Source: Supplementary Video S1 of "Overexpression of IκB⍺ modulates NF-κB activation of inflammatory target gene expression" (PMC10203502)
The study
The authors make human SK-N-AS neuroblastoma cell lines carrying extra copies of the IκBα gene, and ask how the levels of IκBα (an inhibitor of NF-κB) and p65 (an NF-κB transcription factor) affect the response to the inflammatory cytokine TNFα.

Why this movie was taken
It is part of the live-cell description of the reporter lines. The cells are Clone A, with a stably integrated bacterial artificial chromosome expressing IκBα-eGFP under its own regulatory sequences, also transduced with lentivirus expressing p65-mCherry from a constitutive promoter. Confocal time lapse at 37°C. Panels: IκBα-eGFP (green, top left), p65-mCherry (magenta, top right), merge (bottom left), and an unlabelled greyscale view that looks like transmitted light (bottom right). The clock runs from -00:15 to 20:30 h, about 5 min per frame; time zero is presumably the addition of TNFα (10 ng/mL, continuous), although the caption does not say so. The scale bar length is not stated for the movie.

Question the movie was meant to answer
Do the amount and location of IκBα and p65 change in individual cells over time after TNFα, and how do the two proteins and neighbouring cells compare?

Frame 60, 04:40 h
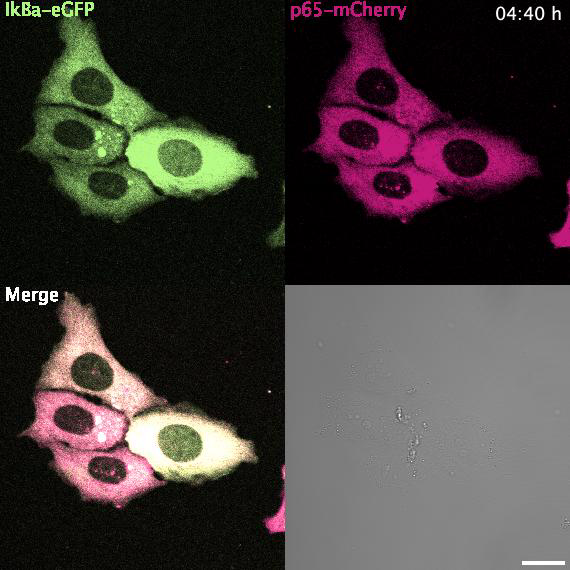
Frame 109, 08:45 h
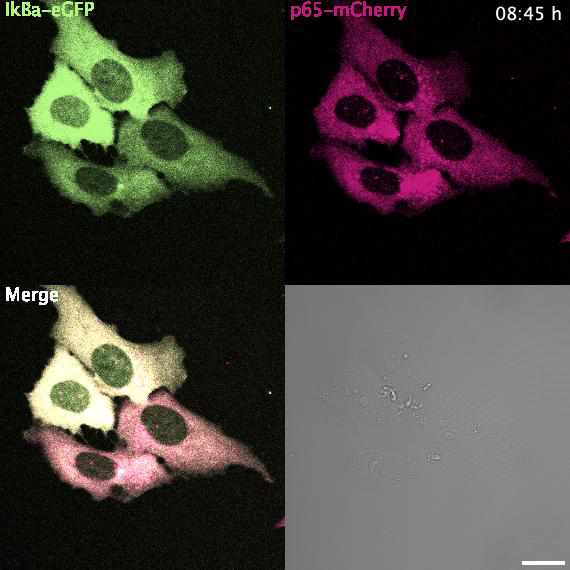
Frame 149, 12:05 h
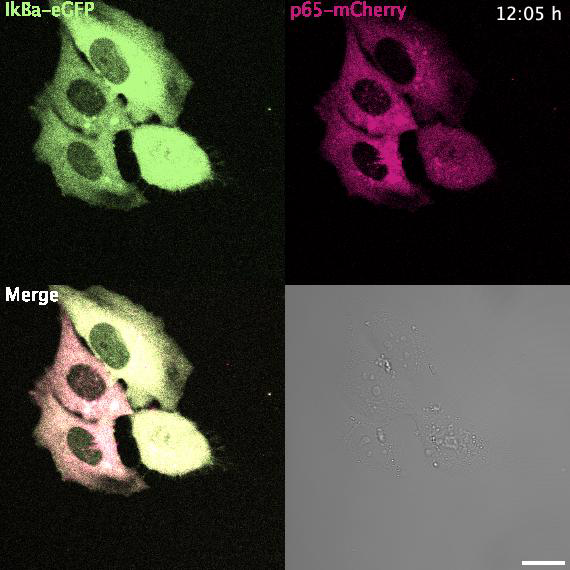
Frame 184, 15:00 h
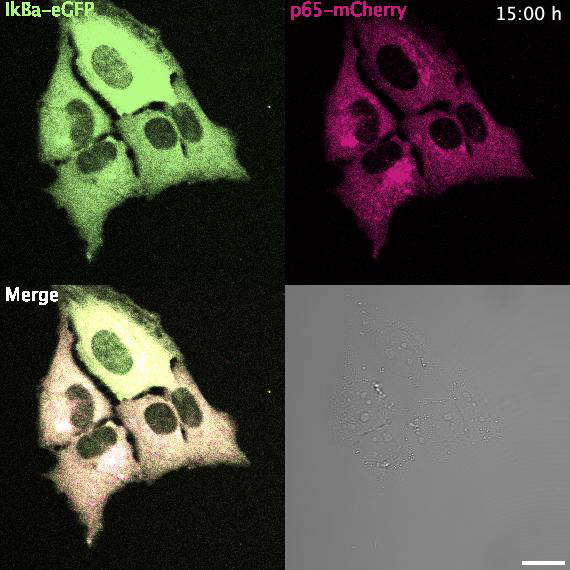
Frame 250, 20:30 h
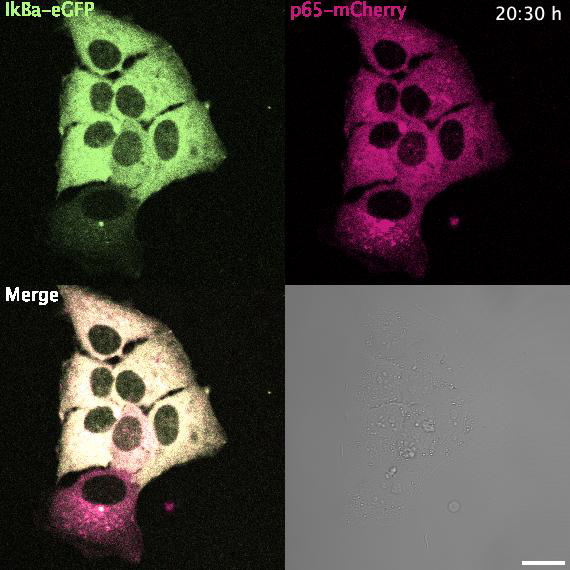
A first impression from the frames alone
Full NF-κB rounds stop hours before division in two cells, while the one undivided cell keeps cycling. The upper and middle-left cells make their last full or partial p65 entries at about 13:00 and 12:30, hold IκBα high, and then divide at about 17:00-17:40 and by 18:30. The lowest cell never divides and still runs full rounds at 15:50, 18:05 and 20:10 in the same medium. Continued cycling in one cell argues against total loss of TNFα. The silence could be a late cell-cycle gate on IKK or on IκBα degradation, or damping that happens to come first in these cells. The right-hand cell weakens a simple G2 gate, because it made a full round at 10:35, only about 85 minutes before rounding up.

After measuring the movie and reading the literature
Two cells stop NF-κB cycling, one continues
In TNFα, two of four cells stopped sending p65 into the nucleus about 4 and 5 hours before they divided while the one undivided cell kept cycling, but a third cell cycled until 85 minutes before dividing and its daughters were then quiet for hours, so a link to coming division is not shown.

What cannot be tested here comes first. There is no cell-cycle marker, no re-dosing of TNFα and no second movie, so the cause of the silence is open.

When IκBα is destroyed, p65 enters the nucleus and re-makes its own inhibitor; under constant TNFα this repeats every two hours or so. The first reader saw two cells stop repeating hours before dividing while an undivided cell carried on. The pixels confirm it. The upper cell's last entry, a weak one, is at 13:05 and it rounds up at about 17:00. The middle-left cell's last clear entry is at 12:30 and it rounds at about 17:45, though its folded nucleus and a shallow IκBα dip at 15:45 make this silence less clean. The lowest cell makes ten entries, the last at 20:10. It is measured in the same late frames, so lost sensitivity does not explain the silence.

The count limits the claim: 2 of 3 dividing founders fall silent first, and the third made a strong entry 85 minutes before rounding. The silence is about one missed round in one cell and two in the other. After the third cell divides, its two daughters show no IκBα collapse for hours, until one begins a partial entry at about 8 hours. A gate confined to the hours before division does not predict that. One daughter's bright nuclear reading just after birth is a patch inside a dark new nucleus, not an entry.

I favour cell-to-cell variable damping, at about 60%. Rounds weakened before stopping in both silent cells, and late nuclear p65 peaks are lower in all four founders, including the one that continues. Against this, the lowest cell weakened at 13:20 and 15:50 and then recovered, and the right cell's last nuclear/cytoplasmic ratio was still 1.16. A cell-cycle influence or a partial fall in TNFα activity remains possible.

The source paper uses the video only to say that oscillations become asynchronous. All five figures and supplementary figures S3 and S5 were viewed; the plotted traces end by about 550 minutes and none is aligned to division.

The nearest known work is from the same group: responses reduced in S phase and restored in G2, with SK-N-AS called damped (PMC4869934), and refractory states mostly shared by sisters and unrelated to time since division (PMC4935804). What is left is a small description: late rounds lost around mitosis under continuous TNFα. Many lineages with a cycle reporter, re-dosed during the silence, would test it.

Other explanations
1. Cell-cycle gate on IKK or IκBα degradation, about 18%. For: 2 of 3 dividing founders silent first, the non-divider not; reduced RelA entry in S phase is published (PMC4869934). Against: 1 of 3 made an N/C 1.16 round 85 min before rounding; published G2 responses are restored in HeLa; the right cell's two daughters are quiet after division. Untestable without a cycle marker.
2. Partial loss of TNFα activity or A20/receptor desensitisation, with cells differing in sensitivity, about 17%. For: upper, middle-left and both right daughters are quiet after about 13-14 h; late entries are lower in all four founders. Against total loss: the lowest cell responds at 18:05 and 20:10 and the left daughter begins an entry at 20:30. Overlaps with damping; re-dosing would separate them.
3. Imaging artefact, under 5%. Clipping hides IκBα swings, not p65 entries; the lowest cell is a positive control; ring sizes agree for the upper cell, less well for the folded middle-left nucleus.
4. The lowest cell is one unusual cell (undivided for 20 h, perinuclear p65 granules), so the contrast rests on one cell. Compatible with 1 or 2; cannot be tested.

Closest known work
Nearest: PMC4869934 (passages opened; same group). NF-κB response depends on cycle phase in HeLa and SK-N-AS: reduced or delayed in S, restored in G2 in HeLa; the SK-N-AS set confirmed only S below G1. SK-N-AS more damped than HeLa. Differs: scores the response to TNFα addition by phase, not loss of late rounds in a running oscillation.
PMC4935804 (passages opened; same group). IκBα-eGFP BAC plus p65-mCherry SK-N-AS; cell-specific refractory states, alike in about 85% of daughter pairs, no correlation with time since division. Differs: paired 5-min pulses, not 20 h continuous TNFα.
PMC4798970 (passages opened). Damped, heterogeneous MEFs, mean 4 peaks in 12 h. No mitosis alignment seen.
PMC2747007 (passages opened). Sustained in 79% of MEFs, others not.
Left as new: only the description of late rounds lost around mitosis in this movie.

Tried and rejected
A first tracking run timed out; a second drifted off the lowest nucleus and was replaced. I rejected the middle-left 13:10 peak (folded nucleus) and the left daughter's 1.50 at 13:10 (bright patch in a dark new nucleus) as rounds. My earlier statements that the lowest cell did not damp and that the right cell showed no decline were too strong: absolute nuclear p65 falls in both. Loss of sensitivity rejected by the lowest cell as positive control. No statistical test: four founders and one non-divider. Searches gave no closer match among titles and openings.

